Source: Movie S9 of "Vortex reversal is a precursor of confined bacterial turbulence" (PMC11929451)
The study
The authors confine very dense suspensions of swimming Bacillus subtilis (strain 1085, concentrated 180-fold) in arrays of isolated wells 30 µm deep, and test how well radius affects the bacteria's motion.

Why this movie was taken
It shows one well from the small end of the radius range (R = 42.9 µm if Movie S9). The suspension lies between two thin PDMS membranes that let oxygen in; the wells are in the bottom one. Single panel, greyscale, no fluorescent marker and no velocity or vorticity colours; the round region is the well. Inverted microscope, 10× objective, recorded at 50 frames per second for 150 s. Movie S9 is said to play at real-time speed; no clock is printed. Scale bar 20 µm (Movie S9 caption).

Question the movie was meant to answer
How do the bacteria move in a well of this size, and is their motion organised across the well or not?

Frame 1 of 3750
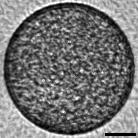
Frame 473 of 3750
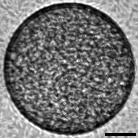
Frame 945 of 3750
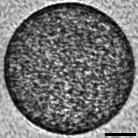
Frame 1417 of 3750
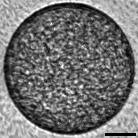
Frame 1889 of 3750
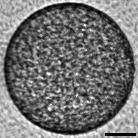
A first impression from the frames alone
No lasting circular body alignment in a well small enough that a single swirl might be expected. Seen: contact-sheet frames throughout the recording show fresh local rod directions each time, with no concentric pattern that persists. The notes measured no average tendency to circle in the central region. Established: B. subtilis 3610 formed one swirl in PDMS microwells up to 90 µm across [PMC8112864], and this well is about 85 µm. Inference: either flow is disordered at a size where a swirl was possible, or a vortex exists in the velocity field while body axes stay disordered. The second case would be striking, because transport would be organised without matching visible orientation. The 30 µm depth may matter, since rods can tilt and recirculate vertically. A different strain, density or boundary could also explain the contrast, and the caption match to R = 42.9 µm is uncertain.

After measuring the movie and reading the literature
Small bacterial well shows no lasting swirl
One well about 86 micrometres wide shows no lasting swirl, as its authors report, yet 26 of 37 wells of nearly the same size in a sister movie kept one rotation direction for 20 seconds, so size alone may not explain it.

The first reader saw no lasting circular alignment in a well about 85 um wide and asked whether the flow is disordered or a vortex hides behind disordered cell bodies.

What could not be tested comes first. Whether texture reports body axes was not validated, because the only control kept two usable frames. Why this well lacks a vortex cannot be settled from one well.

The movie fits Movie S9: its edge lies at 66 pixels, 42.9 um. The absence of a concentric pattern is real in this one well. Tangential order is zero within error near the centre and rises only to 0.02-0.04 toward the wall; 20% concentric synthetic rods would give 0.14. Single rods are not resolved.

My first flow tests equalled shuffled pairs, but missed known vortices, so I discarded them. A second test used the whole-field Movie S1, supplied as sm03, as control. Thinned to 0.32 s it recovered the rotation sign in 144 of 145 steady wells. Applied to this well at matched resolution it found no steady rotation: mean 0.010+/-0.034, and 0 of 7 windows of 20 s beyond |z| = 3, against 24 of 37 wells of similar radius. A small short-lag excess over shuffled pairs leaves brief swirls possible. A lasting hidden vortex is very unlikely.

The paper already states this. Text, Note 1G and caption call the motion random, and Fig S4 shows this well's spin correlation decaying in roughly 1 to 1.5 s while a 44.6 um well stays near 0.95.

The contrast with strain 3610, which forms single swirls up to 90 um, is correctly cited, but strain, concentration, depth and substrate differ.

What remains concerns cause. The paper attributes the random state to small radius, consistent with a theoretical threshold. In its own Movie S1, 26 of 37 wells of 42.4-43.4 um held one direction for 20 s, at a median 5.9 um/s; 4 of 37 did not, and 7 were intermediate. Scaled by the paper's stable state, the simulated threshold falls near 31 um, not 43 um (inference). Against this, the comparison wells lie outside the analysed region, on the side where suspension leaked; 23 of the 26 turn clockwise, matching the bias in Fig S3. Leakage may itself have enabled rotation, although an outside-texture proxy did not favour that (10/13, 10/12, 6/12). Radii carry about 0.5 um uncertainty.

Verdict: real and already the paper's stated result; its attribution to radius alone is open.

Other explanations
1. A lasting vortex with disordered body axes (about 2%). Against: no steady spin, fast decay in Fig S4.
2. Brief swirls of about a second (about 35%, compatible with the best explanation). For: Fig S4 decay resembles the turbulent 49.5 um well; short-lag excess in a check. Against: the excess is small; authors call it individual random motion.
3. Texture cannot report axes, being a 30 um depth seen at 10x, NA 0.4 (about 60% as a reason for weak order). For: 2.6 um correlation length. Its direct control failed.
4. Radius below the vortex threshold, the authors' reading (about 35%). For: their theory has a threshold, and leaked wells may behave as a different, connected geometry. Against: 26 of 37 similar wells rotate; scaled threshold near 31 um.
5. Density, activity or leakage of this particular well (about 45%). For: authors say density variation changes dynamics near the transition; 4 of 37 similar wells lack a held direction; changing texture outside this well (SD 19.8 against 39.1 inside). Against: texture outside may be amplified noise; in Movie S1 an outside-texture proxy for leakage did not favour rotation (held in 10/13, 10/12, 6/12 from low to high).
6. Three-dimensional motion (about 20%). Raised by the authors for smaller wells; not testable here.

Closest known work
Nearest: PMC11929451 (source, opened): same well, same result, same spin correlation. Left over: steady rotation in 26 of 37 wells of nearly the same radius in its own Movie S1, not set against the random state in the passages I read.
PMC8112864 (opened): B. subtilis 3610, swarming and concentrated, forms single swirls at d <= 90 um and mesoscale vortices at d >= 112 um. The first reader's citation is right. Differs: strain, wells on agar, about 70-fold concentration, 22 um depth in the main size series. Planktonic Enterobacter SM3 there loses the single swirl above about 34 um, so outcome depends on strain and state.
PMC11481389 (opened): bacterial turbulence changes at heights of about 10 and 40 um; wide chambers, not small wells.
PMC6203773, PMC12541401 (titles and openings only): vortex lattices; confined E. coli.

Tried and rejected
Polar correlation and local PIV at 0.28 s: null discarded because the positive control in sm02 failed; replaced by a check. Texture against flow in sm02: -0.025 on first pass, possibly from arrow masking; the controlled pass kept 2 frames. sm02 does not behave like its caption: central vorticity colour changes sign 109 times and could not be matched by eye to Figs 1E, 1F, S5 or S6, so it was not used as a stable vortex. First radius scale in Movie S1 was 1.75 um/px (13 of 19 wells in the 42.4-43.4 bin held); corrected to 1.733 um/px from the camera pixel, which gives 26 of 37.

